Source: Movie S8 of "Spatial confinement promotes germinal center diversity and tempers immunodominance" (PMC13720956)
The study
The authors ask how the spatial organisation of germinal centers (GCs), clusters of motile B cells in lymph node follicles, affects B cell responses. They compare control mice with mice lacking parts of the Gα13-Arhgef1 signalling pathway, using live imaging of explanted lymph nodes and B cell receptor sequencing.

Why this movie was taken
It is one of the control recordings: a popliteal lymph node from an immunised Arhgef1+/- Cre-ERT2-Aicda Rosa26-Confetti/Confetti mouse, for comparison with Arhgef1-/- nodes. A tamoxifen pulse makes GC B cells switch on fluorescent proteins at random: RFP red, YFP green, GFP cyan, CFP blue. Second harmonic signal is also blue; macrophages are autofluorescent in several channels. White dashed lines mark the initial GC regions. Gray spheres and trailing gray lines mark cells tracked outside or near GC borders (RFP channel only, though some YFP+ cells are picked up; low-displacement cells filtered out). Single panel, two-photon 60 µm stack about every 35 s for about 117 min; clock in min:sec at bottom right; scale bar 50 µm.

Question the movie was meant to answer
How do labelled cells outside or near the GC borders move, and where do they go relative to the GCs?

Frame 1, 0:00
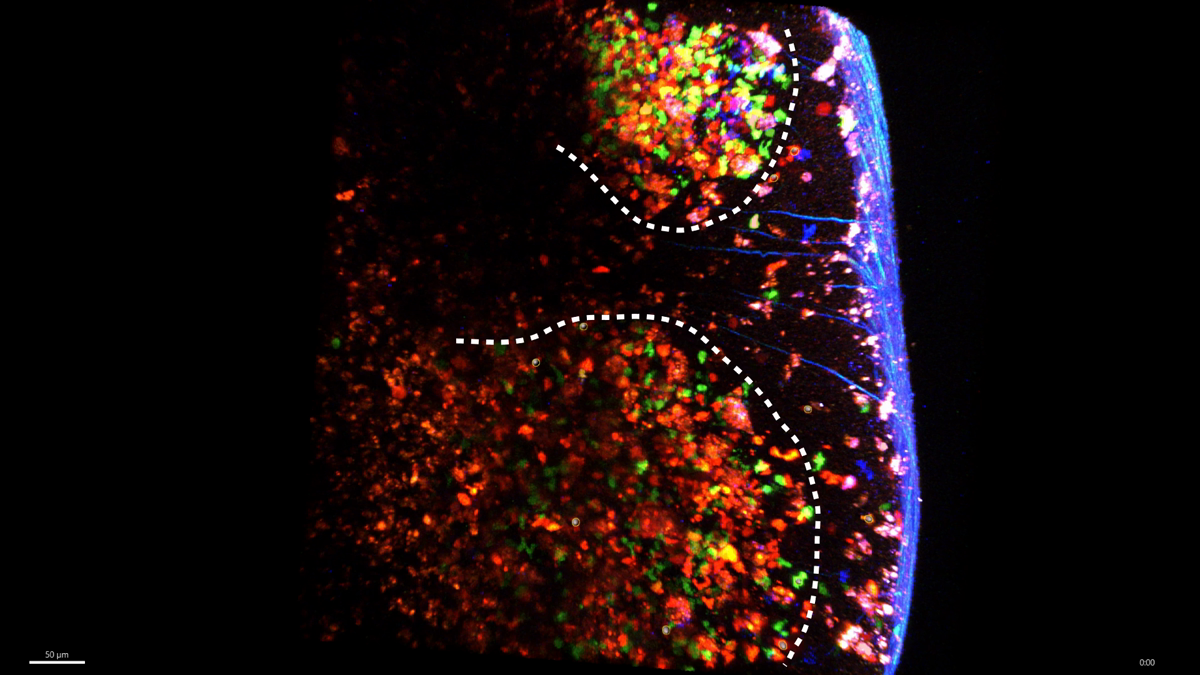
This is the outer cortex of a lymph node, where follicles lie beneath a collagen capsule that shows up by second harmonic signal, with thin collagen strands running inward. Bright multichannel cells lining the capsule are probably autofluorescent subcapsular sinus macrophages; the large, mottled bodies inside the GCs are probably tingible body macrophages, which clear dying B cells.

Two GCs are present. One is densely packed with B cells in mixed Confetti colours, so recombination has marked many founders and no single colour dominates. The other is sparser and mostly RFP+ and YFP+. Colour alone does not identify a clone, and weaker signal in deeper tissue may contribute to that difference.

GC B cells crawl continually, yet normally stay clustered. In other work, S1PR2 signals through Gα13 and Arhgef1 to activate Rho, restraining migration where its ligand, S1P, is higher outside the GC. One Arhgef1 copy should leave this confinement largely working, giving the baseline for the knockout.

At the start, labelled cells are concentrated within both borders, while the follicle between them holds only scattered ones. These may be GC-derived memory cells, plasmablasts or strays, although some are probably macrophages. Tracking spheres mark a few cells near the borders, but one frame cannot show whether they are leaving, returning or passing by.

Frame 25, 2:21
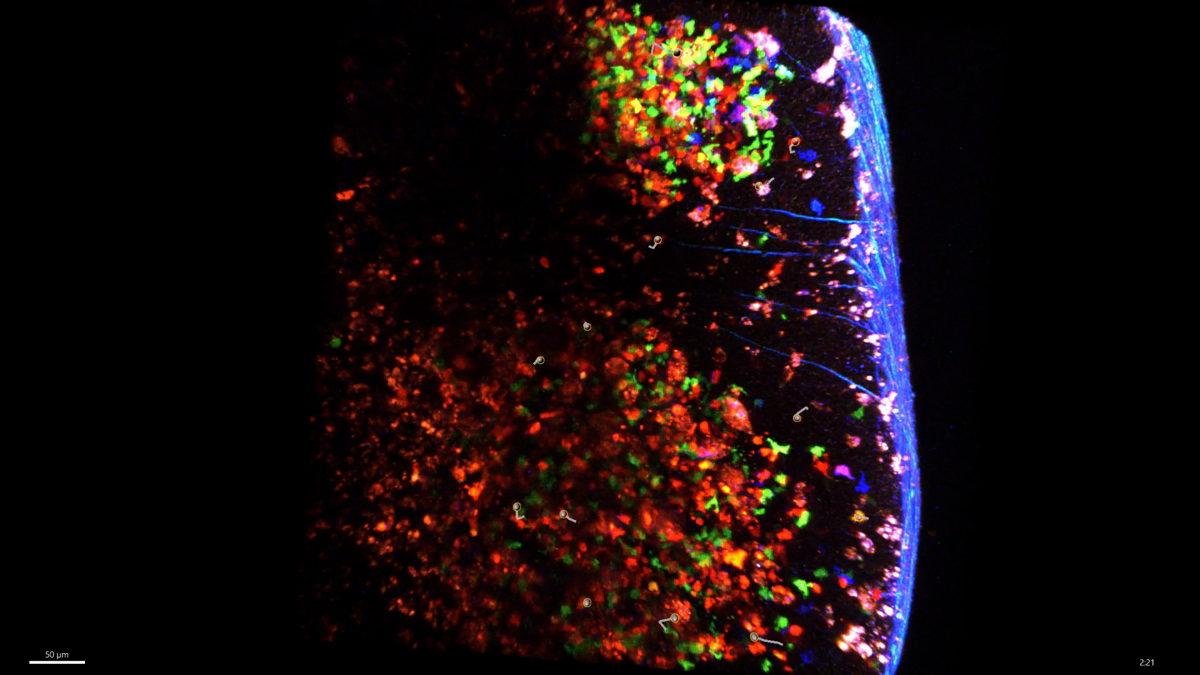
The labelled cells outside the GC borders are actively crawling, while both GCs keep their shape. Collagen strands and the large macrophages stay in place, so the short tracks report migration rather than tissue drift. Tracked cells have moved about 10 to 25 µm in just over two minutes, roughly 5 to 10 µm per minute, a speed typical of follicular and GC B cells in other imaging.

Their directions differ. One cell between the lower GC and the capsule has stepped toward that GC, another at its far edge has moved inward by about 25 µm, and one beside the upper GC has slid along its border. These short paths fit a largely random walk, perhaps with local guidance, and do not establish return or exit. Several tracked cells overlie the lower GC, probably above or below it in this projected stack.

YFP+ cells at the GC edge change shape and position, yet no outward stream appears, consistent with confinement still working.

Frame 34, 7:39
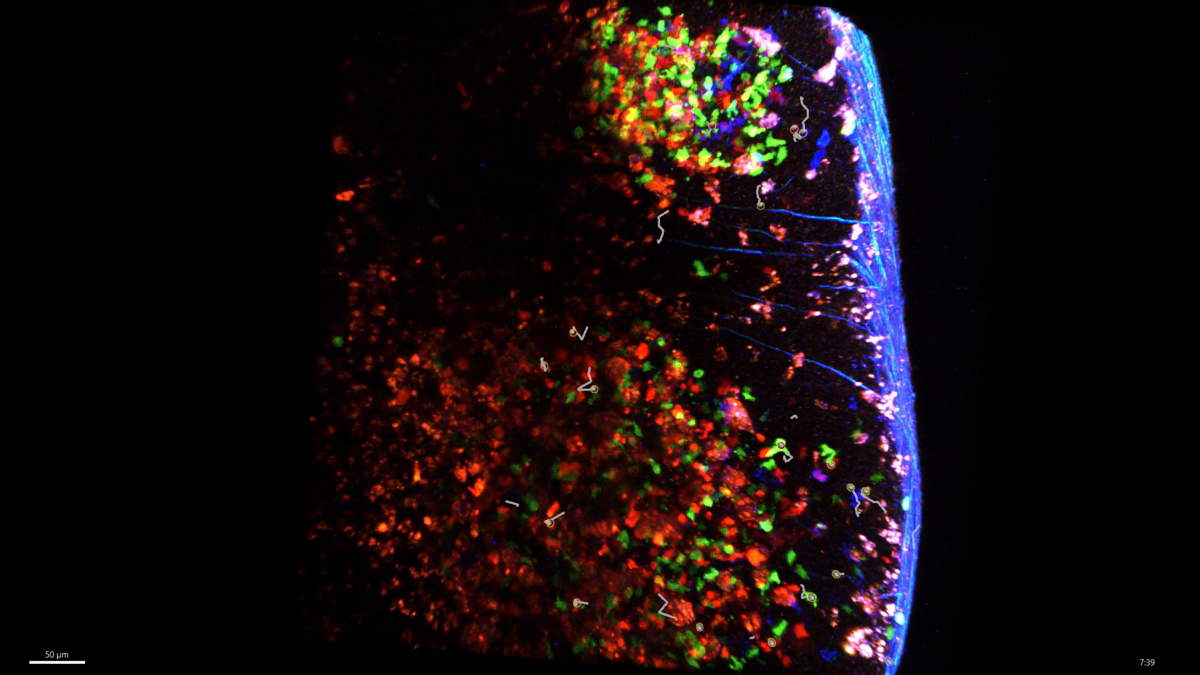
The B cells outside the GCs keep exploring with frequent turns, and their behaviour looks more like searching than a directed exit. The tracked cell between the two GCs crawled about 30 µm to the lower fringe of the upper GC, where its track ends, so entry is possible but not shown. A cell on the capsule-facing side of that GC moved along the border, while another drifted about 20 µm away from it. The cell that had stepped toward the lower GC lost its track before arriving, probably by leaving the volume.

At the lower GC's margin, a tracked YFP+ cell curled back on itself with little net progress, as expected if confinement signals make edge cells turn. A YFP+ cell also appeared between the GCs and edged toward the upper one; its origin is unclear and it may have come from another depth. Inside both GCs, cells have reshuffled while the clusters hold their outlines, so confinement restricts where cells go without stopping motility.

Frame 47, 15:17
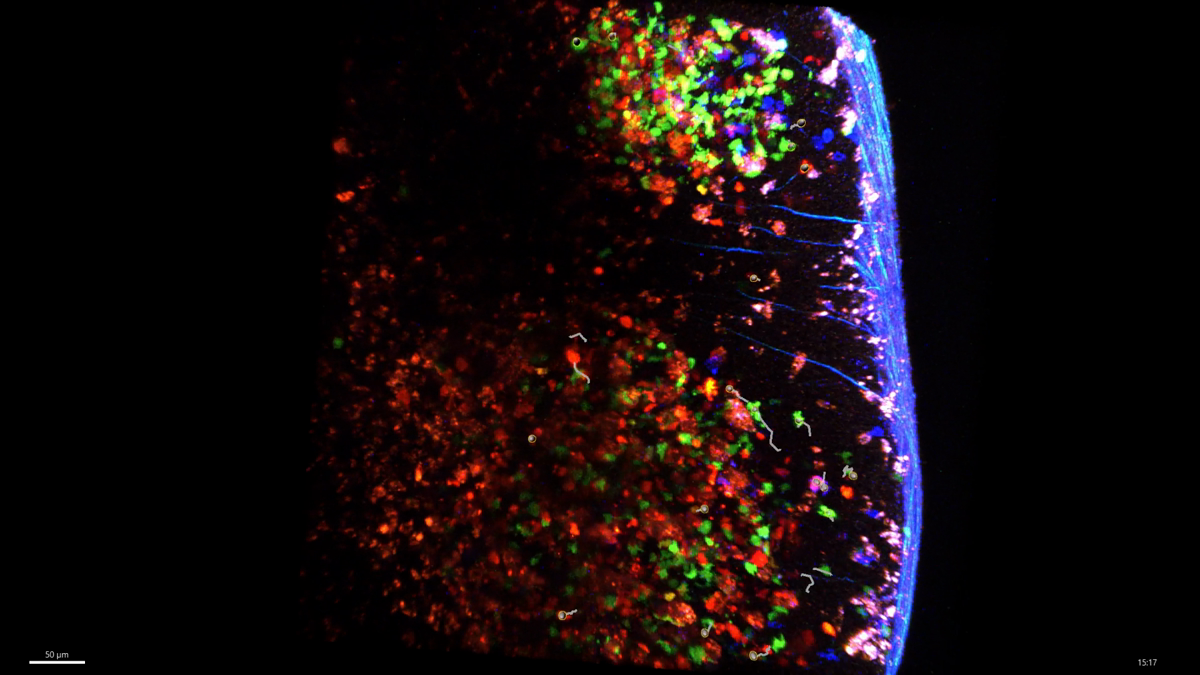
B cells just outside the lower GC patrol along its flank instead of dispersing into the follicle. The tracked YFP+ cell that had curled back on itself slid roughly 30 to 40 µm along the margin, and a second YFP+ cell nearer the capsule took a parallel path of similar length, staying outside. Edge-hugging like this is what residual confinement would produce if cells turn when they meet higher S1P, but chemokines or stromal tracks could also guide them. A cell nearer the capsule coiled tightly in place.

The YFP+ cell between the GCs did not reach the upper one. It moved away from the capsule, dimming as if going deeper, although the fading makes its identity uncertain.

A bright cell positive for both RFP and YFP emerged at the lower GC's edge and stayed there. With two Confetti alleles, one cell can express both, though overlap in depth is possible. Both GCs remain compact. The upper GC already looks more YFP-rich than at the start, but mainly because its RFP signal has faded by about a quarter while YFP has barely changed, so this is not one clone taking over.

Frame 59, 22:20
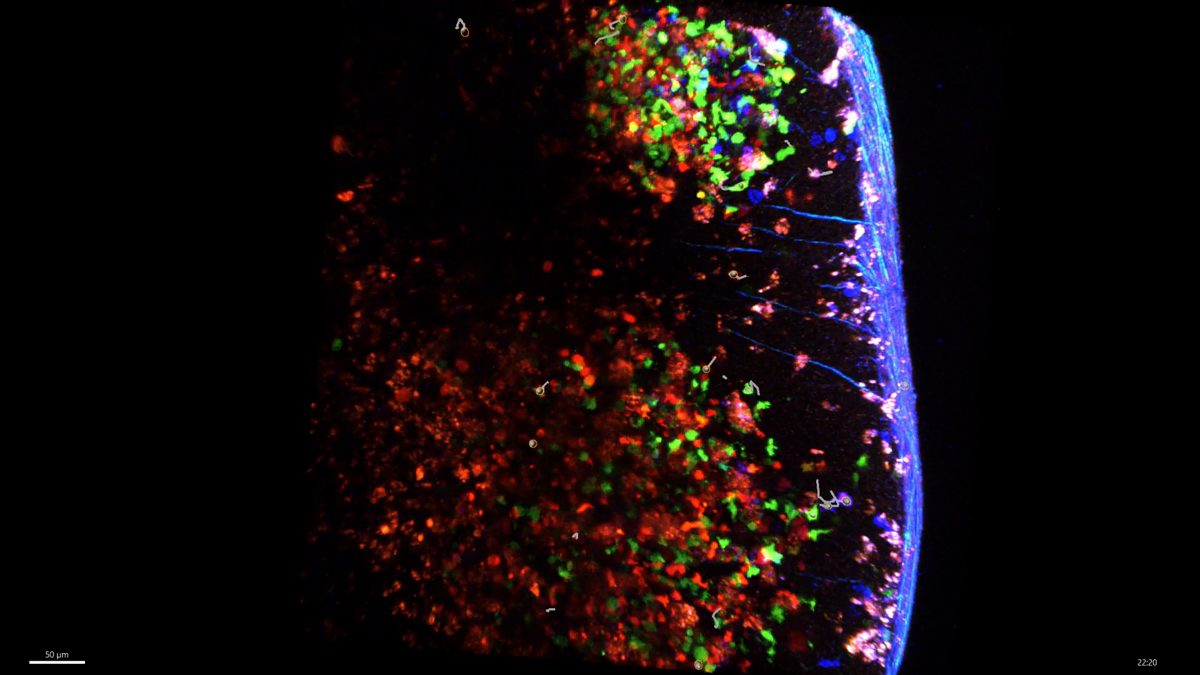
The B cells along the lower GC's capsule-facing edge stop and turn back, so much of the movement here is local recirculation at the border. The second YFP+ cell, which had patrolled nearer the capsule, paused, stretched out and crawled roughly 35 µm back to the GC margin; its track ends early, so its later identity is judged by eye. The other patrolling YFP+ cell went about 25 µm farther along the margin, past a large macrophage, and then doubled back by about 10 µm. The reversals suggest that edge cells remain able to respond to inward or confining cues, though random turns would look the same.

Farther along this flank, a YFP+ cell and a mixed-signal cell met and then parted, the first toward the GC and the second toward the capsule. Their brief contact need not mean signalling. The bright RFP+YFP+ cell could no longer be distinguished.

Between the GCs, a tracked cell drifted about 20 µm away from the capsule and slowed without approaching either one. Just beyond the upper GC, an RFP+ cell dropped about 25 µm into the follicle and turned back within about four minutes. Both clusters remain compact.

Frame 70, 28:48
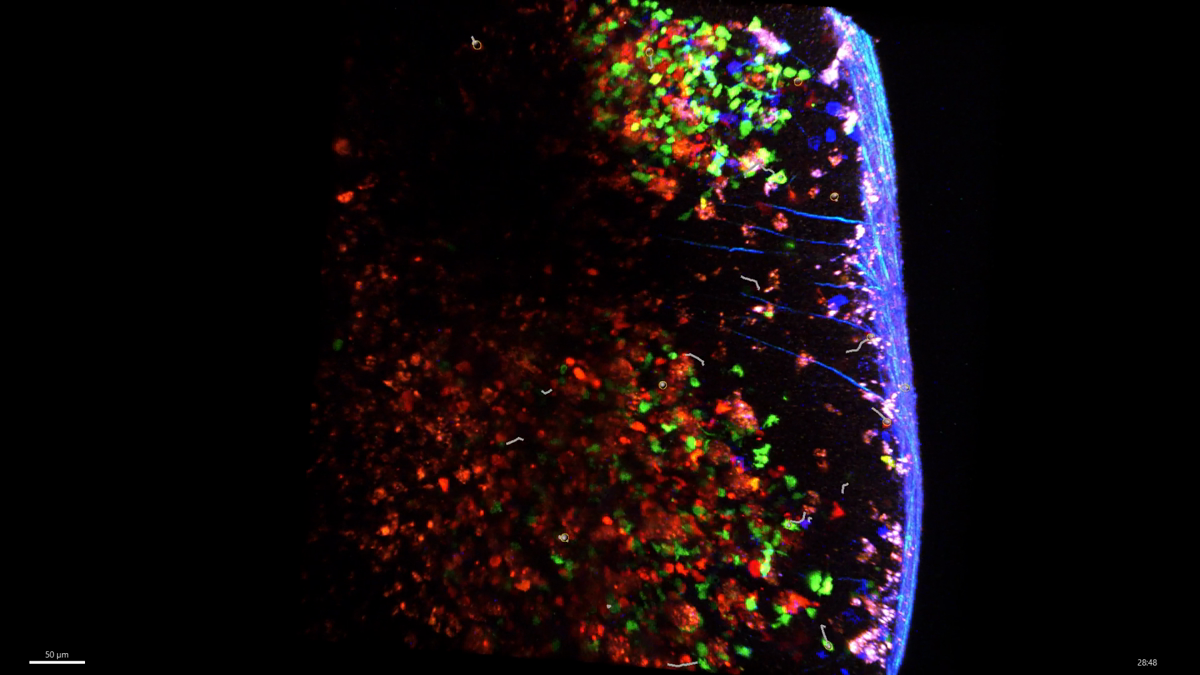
One B cell now steps out of a GC, while cells already outside share no single destination. At the upper GC, a tracked YFP+ cell that had been about 10 µm inside the border slid past a large macrophage and now lies about 10 µm outside it, toward the capsule. This is the clearest outward crossing so far, although it is judged in projection and one step is not escape.

Beside the lower GC, a tracked cell crawled about 25 µm inward to the fringe, and entry cannot be judged. Meanwhile a new tracked cell between the GCs advanced about 25 µm to the capsule lining, and another made a shorter move there. In other work, memory B cells occupy a subcapsular niche (PMC6105623), but without fate markers these could be other B cells or moving autofluorescent macrophages.

The tracked cell that had slowed between the GCs reversed and crawled about 25 µm back toward the capsule, again favouring search over homing. An RFP+ cell appeared just outside the lower GC and lingered, while YFP+ cells farther along this flank edged outward by 15–25 µm, by limited escape or arrival from another depth. Both GCs remain compact, so confinement is leaky at most.

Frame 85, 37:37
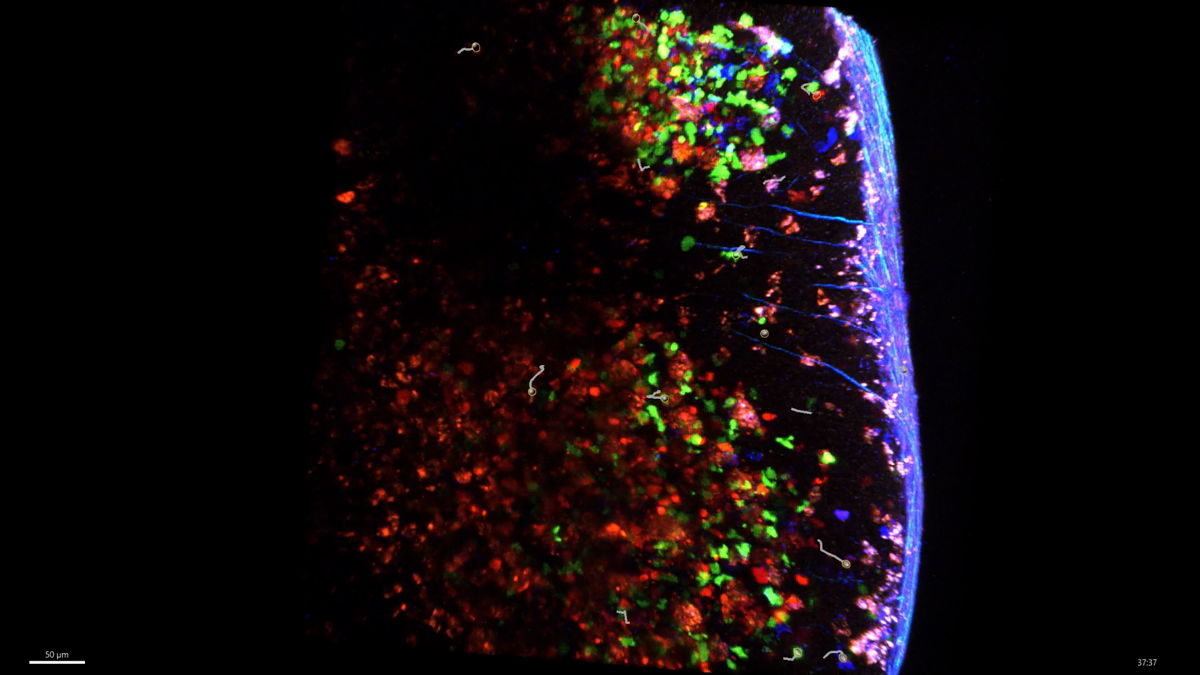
Leaving a GC is reversible for at least one B cell. The tracked YFP+ cell that had stepped out of the upper GC reached a little over 20 µm beyond its border at about 30:30, then turned and crawled roughly 30 µm back, and was within about 5 µm of the border when its track ended near 35:15. An out-and-back trip like this is what working confinement would produce, though a chance turn would look the same.

Near the lower GC, several movements lead outward. A YFP+ cell at its capsule-facing edge crawled nearly 30 µm toward the capsule before fading, probably by changing depth. Farther along, a tracked cell lingered just outside the GC and then covered about 35 µm toward the capsule in under five minutes. These may be limited egress or excursions that reverse later.

A YFP+ cell between the GCs brightened, as if rising into better view, and crawled about 50 µm away from the capsule along a thin collagen strand, then slowed and changed direction. Collagen-associated stroma may guide it, although the overlap could be coincidental. A second, dimmer YFP+ cell, probably deeper, came into view ahead of it. Both GCs remain compact.

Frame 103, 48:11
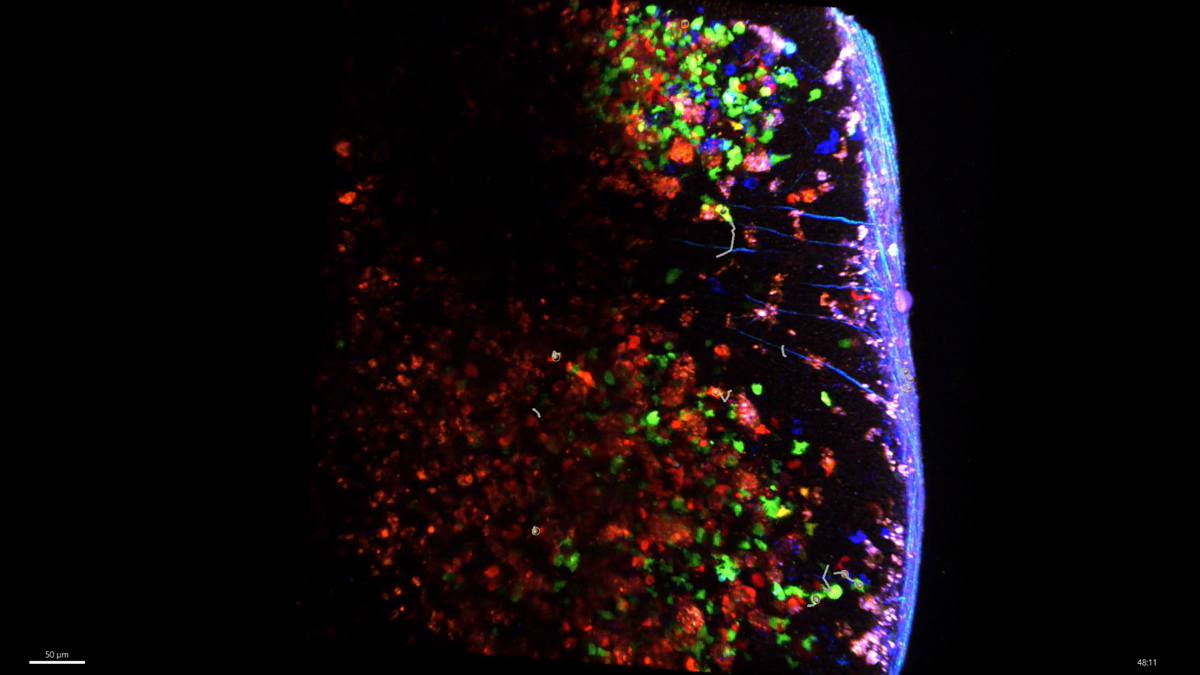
Two B cells crawl in turn to the same place at the upper GC's border. First, the YFP+ cell that had followed a collagen strand turned and crawled nearly 40 µm in under four minutes to a large macrophage-like body there, where it dimmed and its track ended. Then a cell expressing both RFP and YFP came into view between the GCs, probably from another depth, followed the strand briefly, turned, and reached the same body, about 65 µm from where it appeared nine minutes earlier. It now lies on the border as drawn at the start, still short of the dense cluster. A dim YFP+ cell also came to this body from the GC side.

Follicular chemokines, stroma or the macrophage itself could draw cells here, but a persistent random walk could look the same, and the origins are unknown, so this is approach rather than proven return. The dimmer YFP+ cell instead drifted away from the capsule, then turned and began heading back.

Beside the lower GC, tracked cells near the capsule turned repeatedly within a small area, so the earlier outward runs have not become sustained departure. A bright YFP+ cell came out about 20 µm beyond this GC's border. Both GCs remain compact.

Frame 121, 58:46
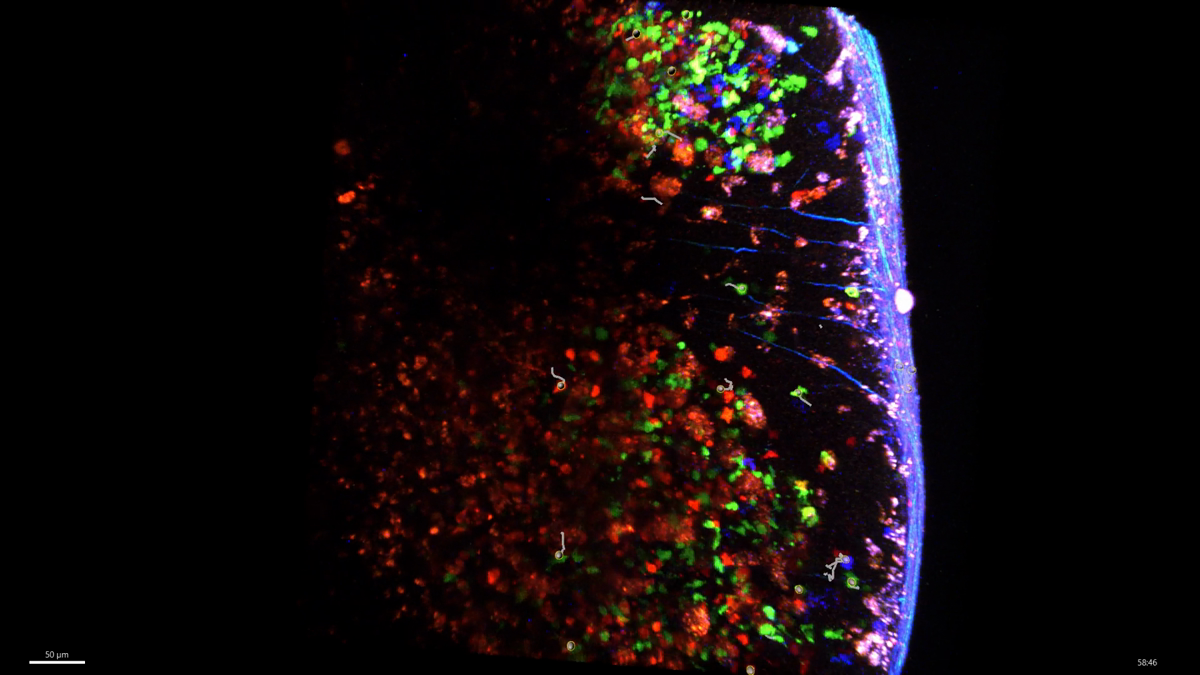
At both GCs, B cells now appear to cross inward. The RFP+YFP+ cell overlapped the macrophage-like body at the upper border, and a tracked cell that is probably the same one emerged on the GC side and crawled about 50 µm away from the capsule. It stayed some 15–20 µm inside the border as drawn at the start, along a sparse rim rather than in the dense core. Its RFP signal is weaker than before and a dim YFP+ cell travels beside it, so identity is not certain, and a different depth could mimic entry.

Beside the lower GC, the bright YFP+ cell that had been about 20 µm outside crawled nearly 50 µm back to the border by about 55:00 and then appeared to continue inside among other YFP+ cells. Tracked cells near the capsule turned within roughly 20 µm. Farther along this flank, a YFP+ cell came to overlie a mottled macrophage-like body outside the GC and stayed for at least five minutes.

The dim YFP+ cell between the GCs brightened as it crawled about 60 µm toward the capsule, at roughly 6 µm per minute, passing close to a dim CFP+ cell. Other new tracked YFP+ cells made only short moves. Both GCs remain compact.

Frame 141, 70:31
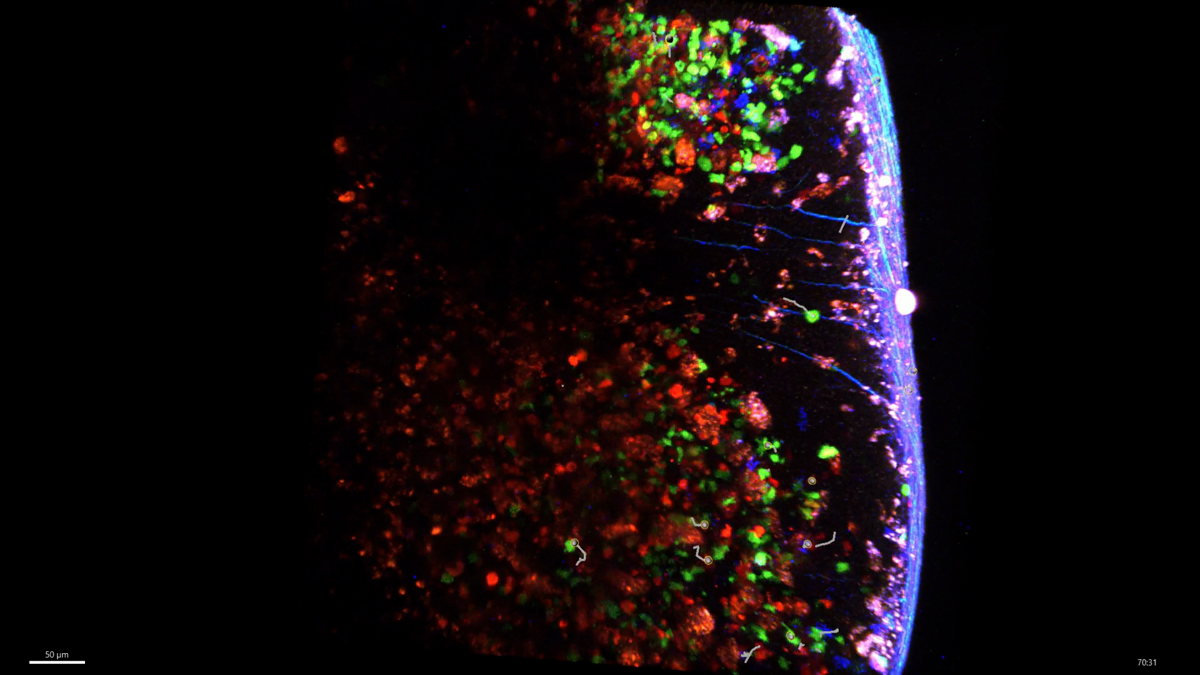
The follicle between the GCs hosts the most persistent migration so far: the YFP+ B cell that had come up from deeper tissue kept crawling for nearly 70 µm at about 6 µm per minute, heading toward the capsule with little turning and a rounded, bright profile. In other work, EBI2 guides B cells to the outer follicle, and S1P draws GC-derived memory cells to the subcapsular sinus (PMC9072412). Either may apply here, but a long random run remains possible. A second YFP+ cell left the capsule lining and curved along it, ending about 70 µm away, level with the upper GC's near side, before it was lost. Another YFP+ cell appeared within the lining and stayed there.

At the lower GC, a tracked YFP+ cell crossed outward, from over 25 µm inside the border to about 10 µm outside in six minutes, and then turned back. Slow movement of the whole tissue toward the capsule accounts for part of that distance. One tracked cell moved about 20 µm inward toward another that lingered on a mottled body at the margin. The YFP signal at the mottled body farther along nearly vanished at about 61:00, then re-emerged there and brightened, probably one cell changing depth. Both GCs remain compact, so outward and inward traffic coexist.

